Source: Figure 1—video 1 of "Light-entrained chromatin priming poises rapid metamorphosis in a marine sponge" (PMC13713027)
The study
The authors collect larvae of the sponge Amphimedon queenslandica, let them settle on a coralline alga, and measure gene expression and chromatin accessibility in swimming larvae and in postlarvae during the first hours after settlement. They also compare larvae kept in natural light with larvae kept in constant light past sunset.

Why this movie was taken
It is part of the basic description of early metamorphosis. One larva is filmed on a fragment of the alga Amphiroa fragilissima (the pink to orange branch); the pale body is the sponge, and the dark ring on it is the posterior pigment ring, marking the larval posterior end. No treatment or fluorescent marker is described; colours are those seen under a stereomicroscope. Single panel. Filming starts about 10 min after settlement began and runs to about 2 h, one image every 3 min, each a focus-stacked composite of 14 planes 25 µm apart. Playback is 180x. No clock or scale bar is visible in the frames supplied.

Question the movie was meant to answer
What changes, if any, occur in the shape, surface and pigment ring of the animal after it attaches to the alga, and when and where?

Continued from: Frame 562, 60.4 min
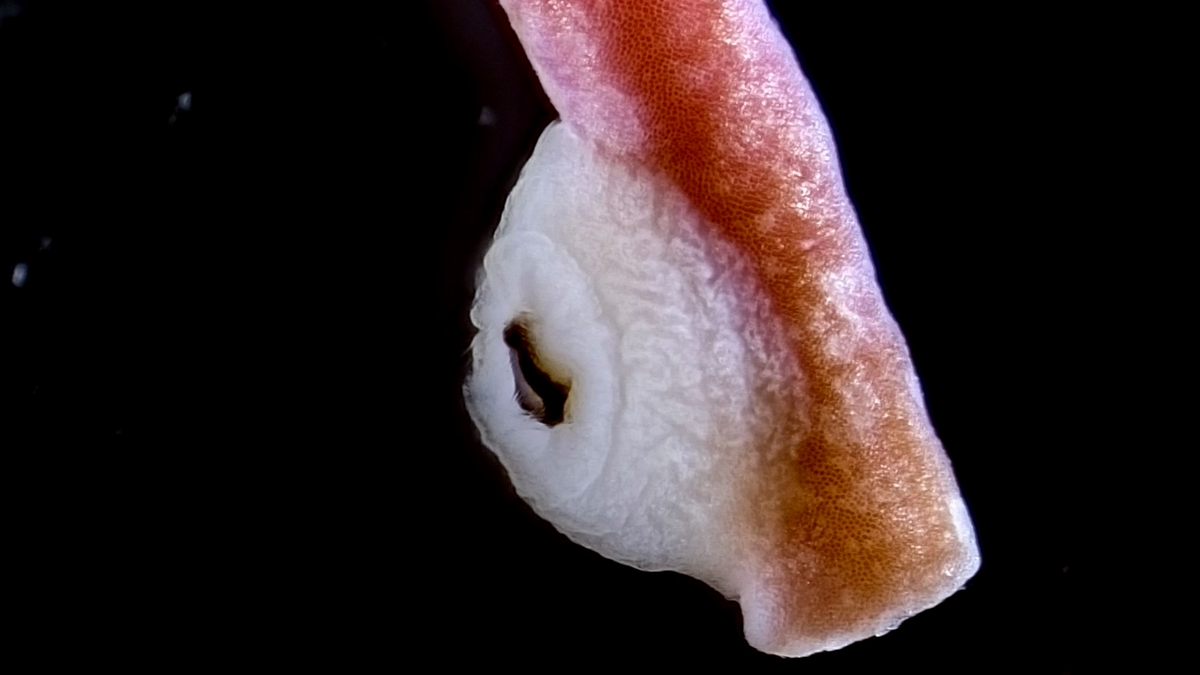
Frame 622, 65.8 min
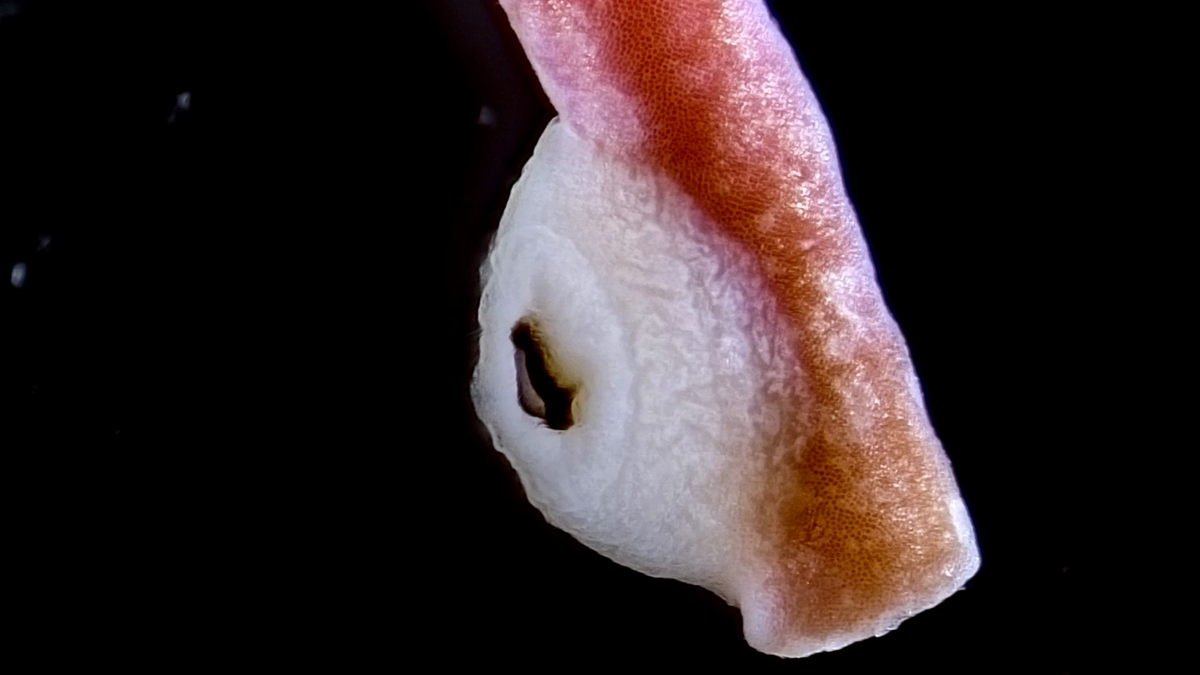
The postlarva's posterior cap is merging with the rest of the body while the sinking of its pole slows. The groove bounding the cap shallows, first toward the lower flank, and the lower contour fills outward slightly into a more even dome. The scalloped lip around the recess also smooths. This extends the earlier flank smoothing posteriorly, probably as cells or fluid redistribute beneath the epithelium or its tension relaxes.

The pigment ring moves inward by only about a twentieth of its length, and the lip retreats about as far. The lower contact creeps along the branch by a similar amount, and surface folds between ring and alga slide toward the branch slightly farther than the ring. This looks more like the whole body flattening onto the alga than further infolding of the pole. Most ciliary strands along the recess's free side disappear, leaving short ones near the lower end and a wisp past the lip. They may be retracting, shed or folded out of view.

The ring's irregular outline persists and widens a little, and its body-side brown fringe becomes softer and slightly broader. Pigment cells may be loosening there, although pigment showing through a tilted wall could look similar.

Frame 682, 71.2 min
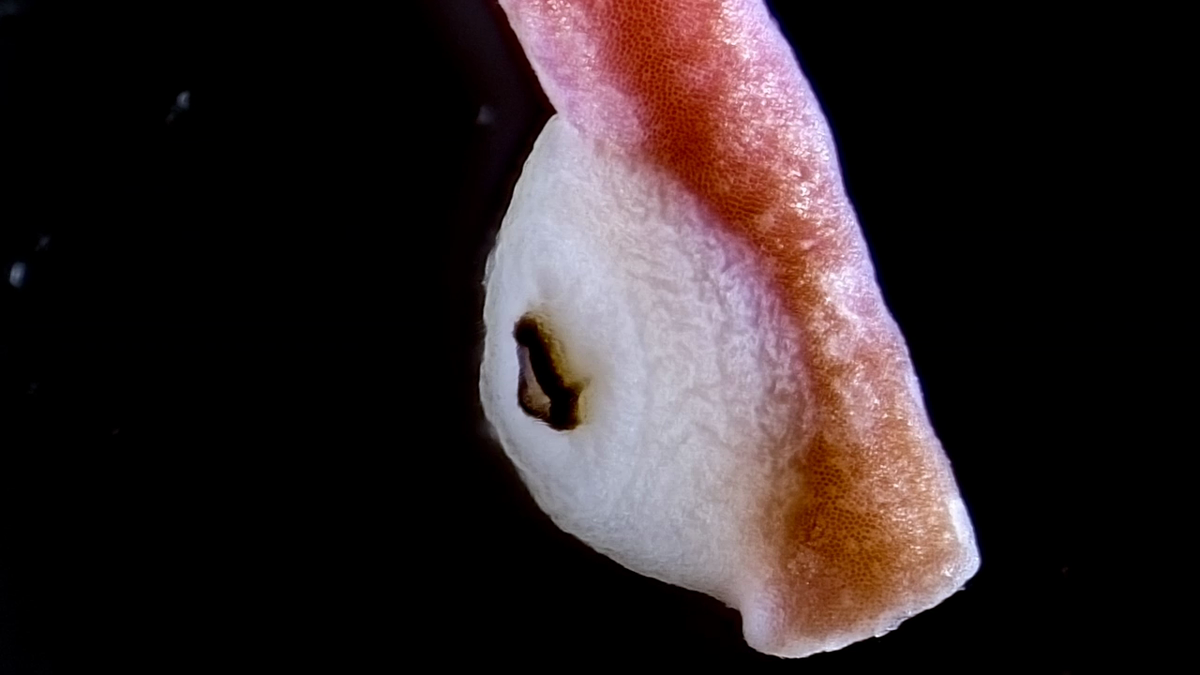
The postlarva is merging its last distinct posterior territory into a single dome and flattening against the alga, while the inward travel of its pole has nearly stopped. The groove bounding the cap is still traceable midway through the interval, then almost vanishes, and the lip's scalloped contour becomes a smooth arc. The lip retreats slightly toward a nearly stationary pigment ring, so the recess is probably becoming shallower rather than engulfing the pole. Relaxing epithelial tension, or cells and fluid redistributing beneath it, could explain this smoothing.

The ring opens: its outline widens by about an eighth and more of its pale interior shows. Meanwhile the wrinkled surface between ring and alga slides toward the branch by about a fourteenth of the ring's length, twice as far as the ring. The descending flank may be stretching or turning the pole. The ring's free-side wall also thickens at the lower corner, and a brown spur sharpens on its body side. A change confined to parts of the ring supports uneven pull or loosening contacts between its cells better than tilt alone, though no pigment cells visibly detach. Few ciliary strands remain discernible.

Nearer the alga, wrinkles become finer and more even, and the basal margin keeps creeping along the branch at both ends, so spreading continues beside local surface reorganisation.

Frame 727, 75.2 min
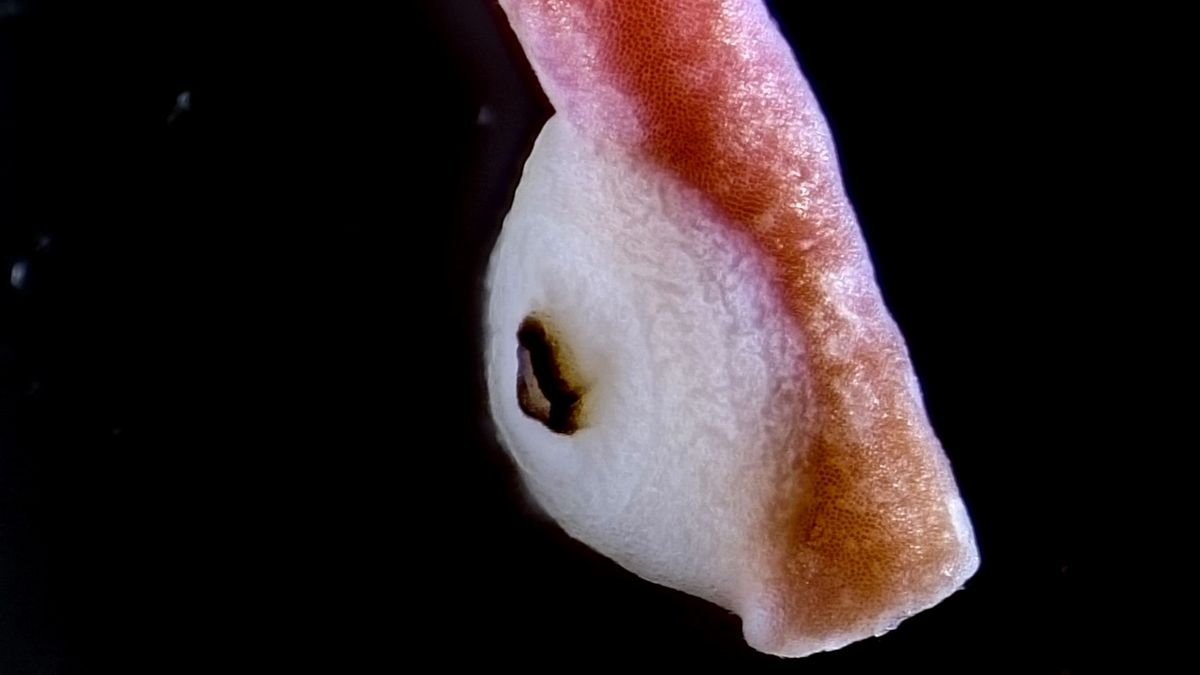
The postlarva's posterior pole is settling, while its flanks keep descending toward the alga. The free-side contour retreats by only about a twentieth of the pigment ring's length and the ring hardly moves, so compaction of the pole has nearly paused. The surface between ring and alga still slides toward the branch by about a twentieth of the ring's length, and the lower contact creeps along the branch by a similar amount, so flattening at the base has not stopped. The lip again retreats slightly more than the ring, adding modest support to the idea that the recess is becoming shallower.

In the middle and basal bands, continuous wrinkles break into finer, mottled patches, leaving a smoother opaque posterior zone around the ring. Local rearrangement or rounding of surface cells is a better explanation than continued buckling, though the frames do not resolve individual cells.

The ring keeps its length and widens a little more. Its body-side spur blunts in the later imaging step into a softer, uneven brown fringe, so the spur looks like a changeable deformation rather than an outgrowth. Contacts between pigment cells may be loosening, but tilt or pigment seen through tissue remains possible, and no cells visibly detach.

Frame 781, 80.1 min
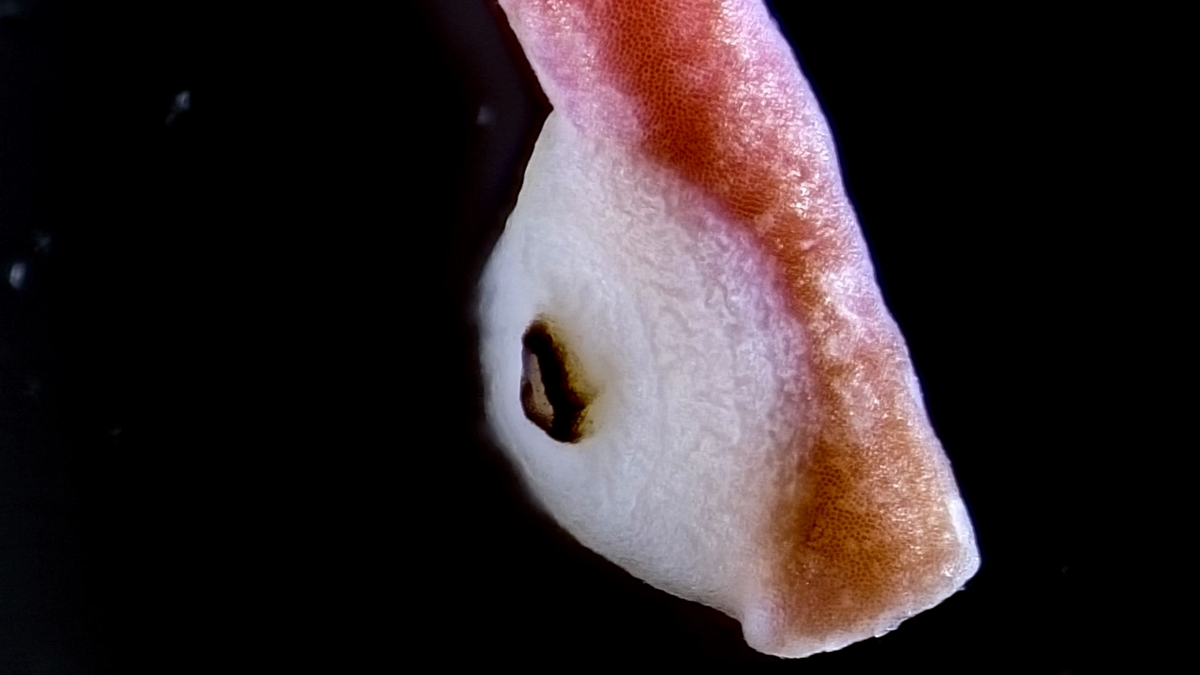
The postlarva's posterior pole is sinking again while the upper part of the lip around it swells outward, so the pause at the pole was brief. The pigment ring moves inward, partly along the branch, by about a fifteenth of its length, mostly in the later imaging step. The lip beside its upper end advances the opposite way by about a twenty-fifth, mostly in the earlier one; the lip beside its lower half hardly moves. Opposite movements rule out whole-body drift and deepen the recess, ending its shallowing.

The upper flank becomes slightly concave beside the bulge, while the basal margin creeps outward slightly at both ends. Since the bulge begins before most of the ring's movement, the sinking pole is unlikely to be its only cause. Local contraction of the upper flank could push cells or fluid into the lip, or the ring may be tilting.

The ring remains a closed, dark structure. The notch in its body-side wall evens out, so that irregularity was at least partly reversible, while the soft brown fringe persists without visible shedding of pigment cells. The mottled surface nearer the alga changes little.

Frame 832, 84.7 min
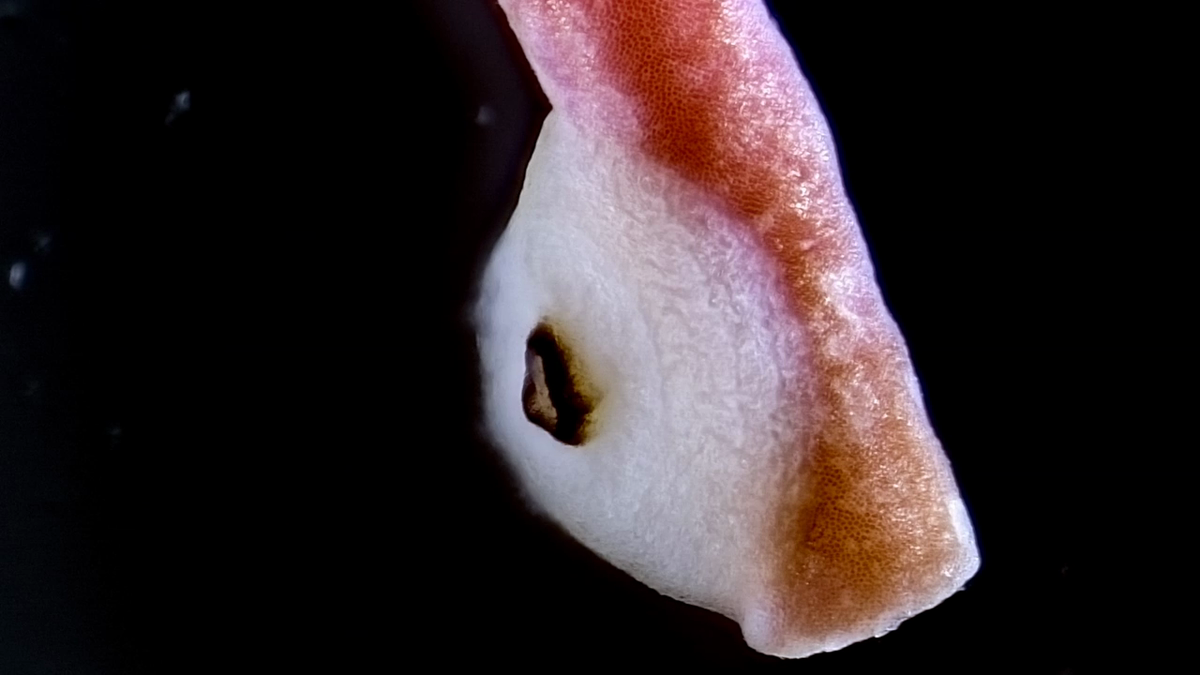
The postlarva's posterior pole keeps sinking at an unchanged pace while its lip bulges slightly farther on the upper side. In this single imaging step the pigment ring moves inward by about a thirtieth of its length, as fast as in each step of the last interval. The lip's upper shoulder moves outward by a fortieth or so, and the flank between it and the alga stays concave. The two movements are too similar and too small here to show which drives the other: the sinking pole could displace cells or fluid into the lip, or the upper flank could be contracting locally. The lower contact continues to creep along the branch.

The lip's outer edge also changes from a fairly clean contour to a soft, uneven fringe, at the upper shoulder and toward the lower flank. Surface cells may be loosening or rounding there, or mucus or ciliary remnants may be collecting, though movement during focus stacking could blur the edge too.

The ring stays closed and dark, widens slightly, and its brown body-side fringe shows no clear pigment shedding. Nearer the alga, the mottled surface persists with little change.

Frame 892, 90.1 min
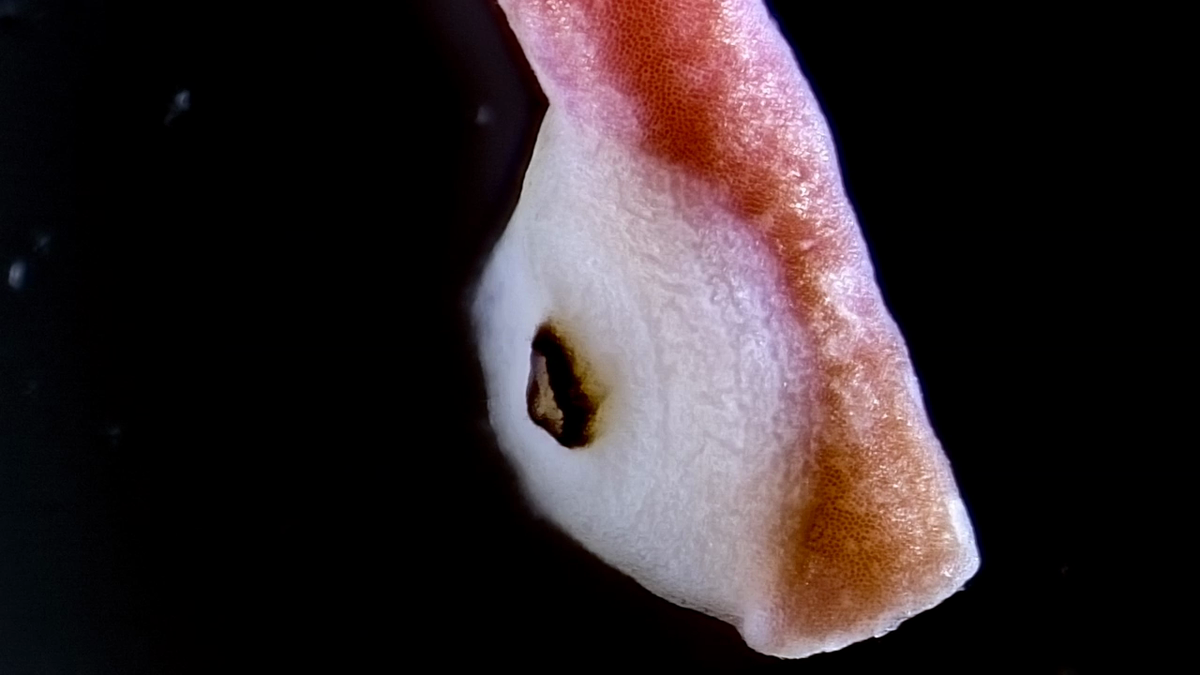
The postlarva's lip is becoming more lopsided as its posterior pole goes on sinking. The pigment ring moves inward by about a twentieth of its length over two imaging steps, close to its recent pace, while the surface between ring and alga has almost stopped sliding toward the branch. The ring is therefore moving relative to the tissue around it, which favours infolding of the pole over further whole-body compaction, although a slow tilt could contribute.

The lip beside the ring and toward the lower flank retreats by only about a fortieth of the ring's length. The upper shoulder bulges marginally, leaving a sharper corner above the concave upper flank. Such opposite behaviour within one lip argues against general swelling by fluid. Tissue is more probably being shifted locally toward the shoulder, or the flanks are contracting unequally. The lip's edge stays soft and uneven, so that fringe was not a single-image blur, but its cellular origin remains unresolved.

The ring keeps its length and stays closed. Its inner border looks more jagged, consistent with uneven contacts between its cells, though no pigment cells visibly detach. Nearer the alga, fine winding furrows persist, and the contact edge creeps along the branch at both ends, most at the lower one.

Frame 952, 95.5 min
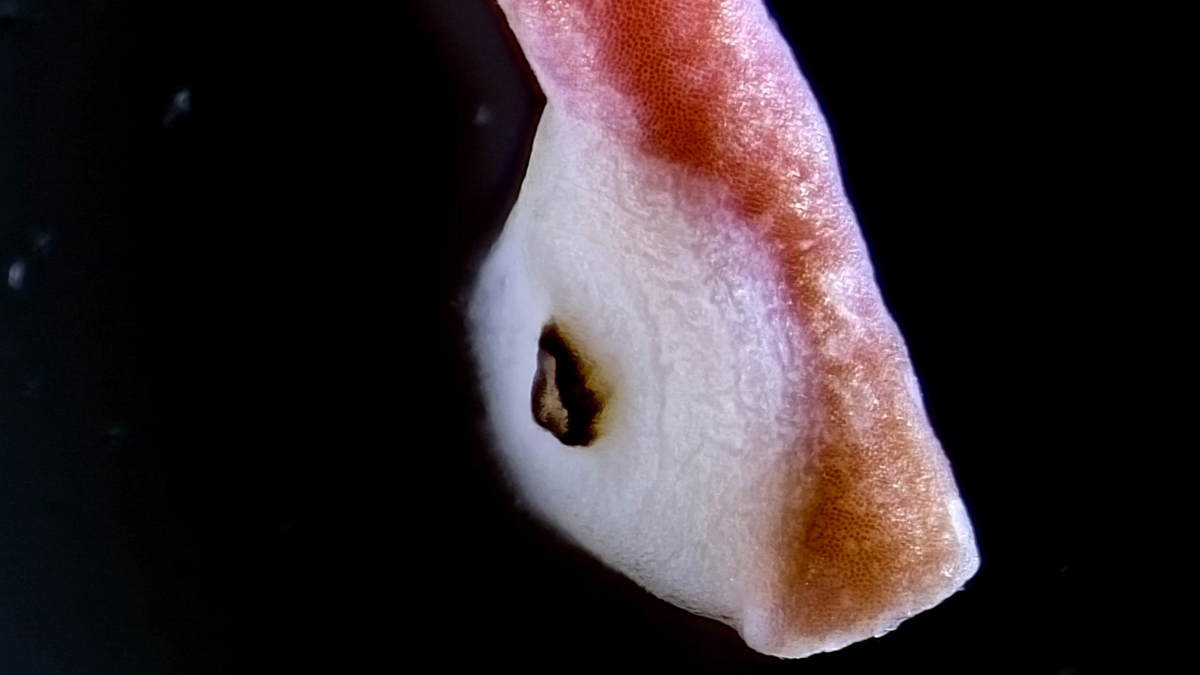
The postlarva's lip is swelling outward again while its pole continues to sink. In two imaging steps the lip advances by a thirtieth to a twentieth of the pigment ring's length at the upper shoulder, beside the ring and toward the lower flank. The ring moves toward the alga by about a twentieth, evenly over both steps. The shoulder's sharp corner softens into a broader arc, so the lopsidedness in my last note was partly transient. Lip and pole now move apart together, so tissue or fluid displaced by the sinking pole may be filling the lip; contraction of the flanks could do the same, and a small tilt could mimic part of it. The surface between ring and alga no longer moves toward the branch, so the pole is sinking relative to its surroundings.

The lip's edge becomes softer and fuzzier, consistent with loosening surface cells or secreted material, though defocus could add to the blur.

The ring stays closed, and its outline and pale opening keep about the same size. Its brown fringe persists without visible pigment shedding. The upper contact creeps a little farther along the branch, and the wrinkled surface near the alga changes little.

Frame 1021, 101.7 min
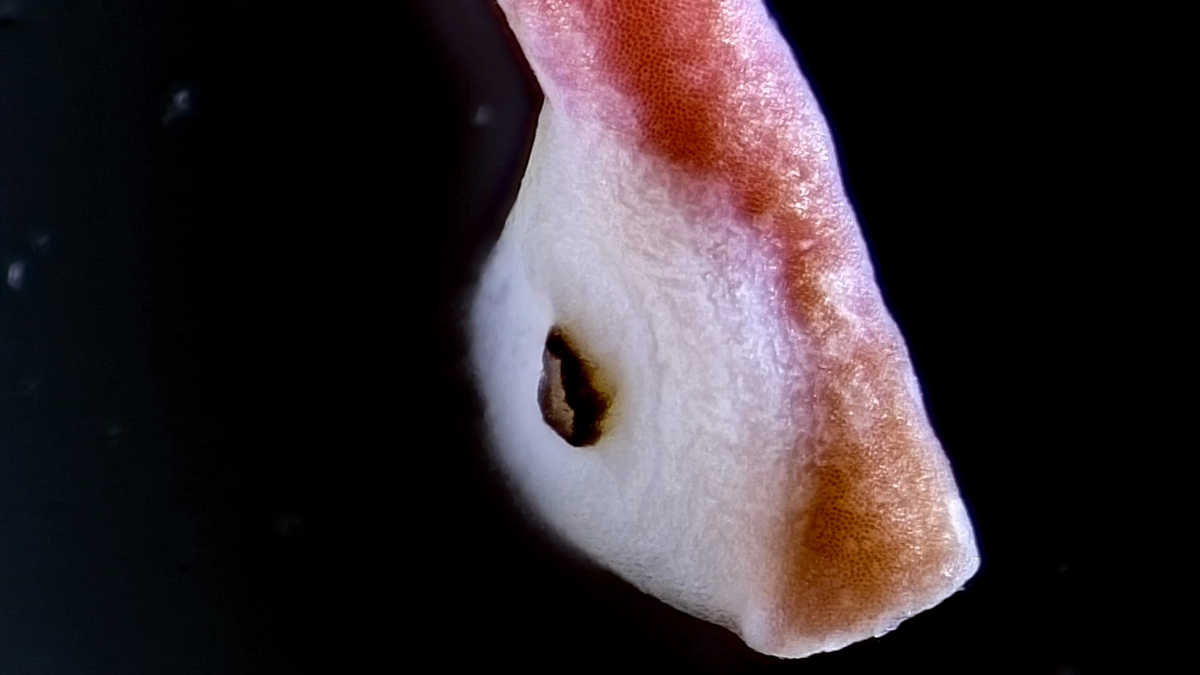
The postlarva's posterior pole keeps sinking while the upper flank, which had been bulging, begins to subside. The pigment ring moves toward the alga by about a fifteenth of its length, spread over the whole interval, and the surface between ring and alga does not follow it. The lip beside the ring holds its position. The upper flank nearer the branch stays swollen through the first steps, then falls back by about a twenty-fifth of the ring's length in the last. Pole and flank therefore move independently here, which weakens a simple picture of the sinking pole inflating the lip.

The ring also begins to shrink. Its outline becomes slightly shorter and narrower and its darkest area falls by about a tenth. Its upper end recedes beside the crease where the lip meets the upper flank, while the pale opening hardly changes. Neighbouring tissue may be starting to cover that end as the pole infolds, the ring may be contracting, or pigment may be thinning; tilt could mimic part of this.

The ring stays closed, and its brown fringe shows no clear pigment shedding. The lip's fuzzy edge and the long furrow and fine wrinkles toward the alga persist, and the contact still creeps slightly along the branch at both ends.

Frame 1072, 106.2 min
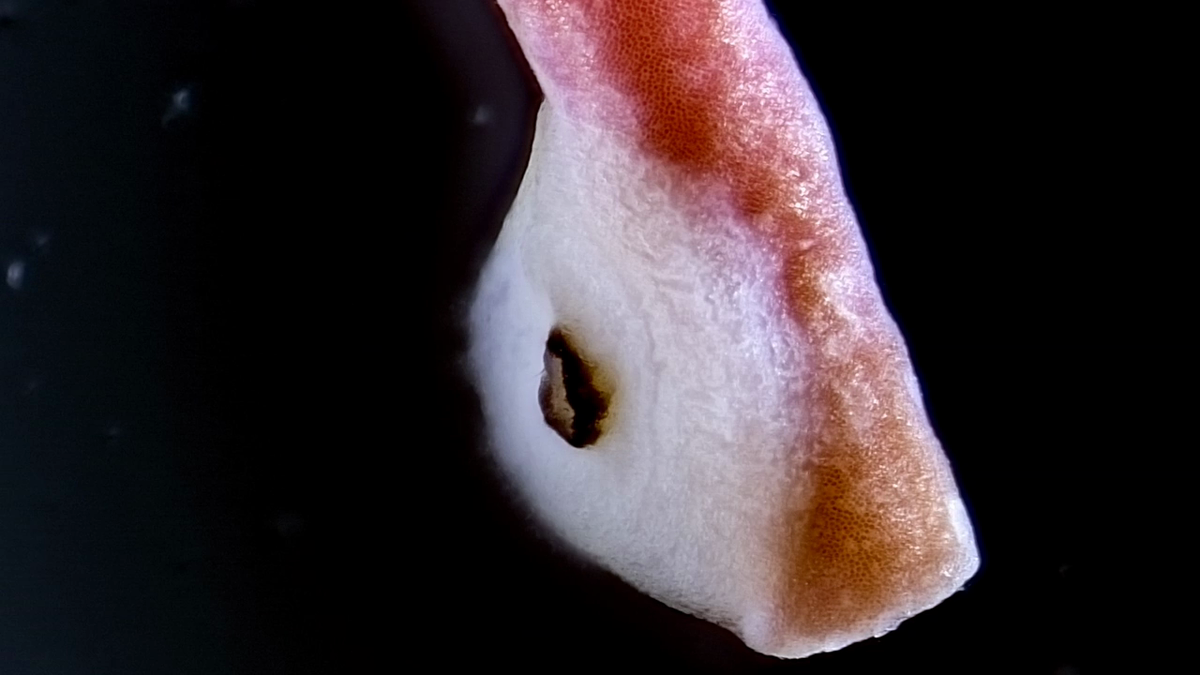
The postlarva's posterior pole has almost stopped sinking. Over this single imaging step the pigment ring keeps its position and length, and the basal margin advances almost imperceptibly, so the steady inward travel of the last few notes has given way to a halt, though one step cannot show how lasting it is. The ring's shortening also pauses, which gives no new support to neighbouring tissue progressively covering its upper end.

The remaining change is small and local. The ring's pale opening keeps its size but stays jagged, so contacts between ring cells may be uneven there; the brown fringe persists and no pigment visibly disperses. One or two short, fine strands stand out against the pale lip beside the ring's free-side wall, probably remnants of the long cilia. The lip's fringe becomes more tufted at the upper shoulder, which fits loosening surface cells or secreted material better than a smooth intact epithelium, although the cells are not resolved. Toward the alga, the long furrow and fine wrinkles persist.

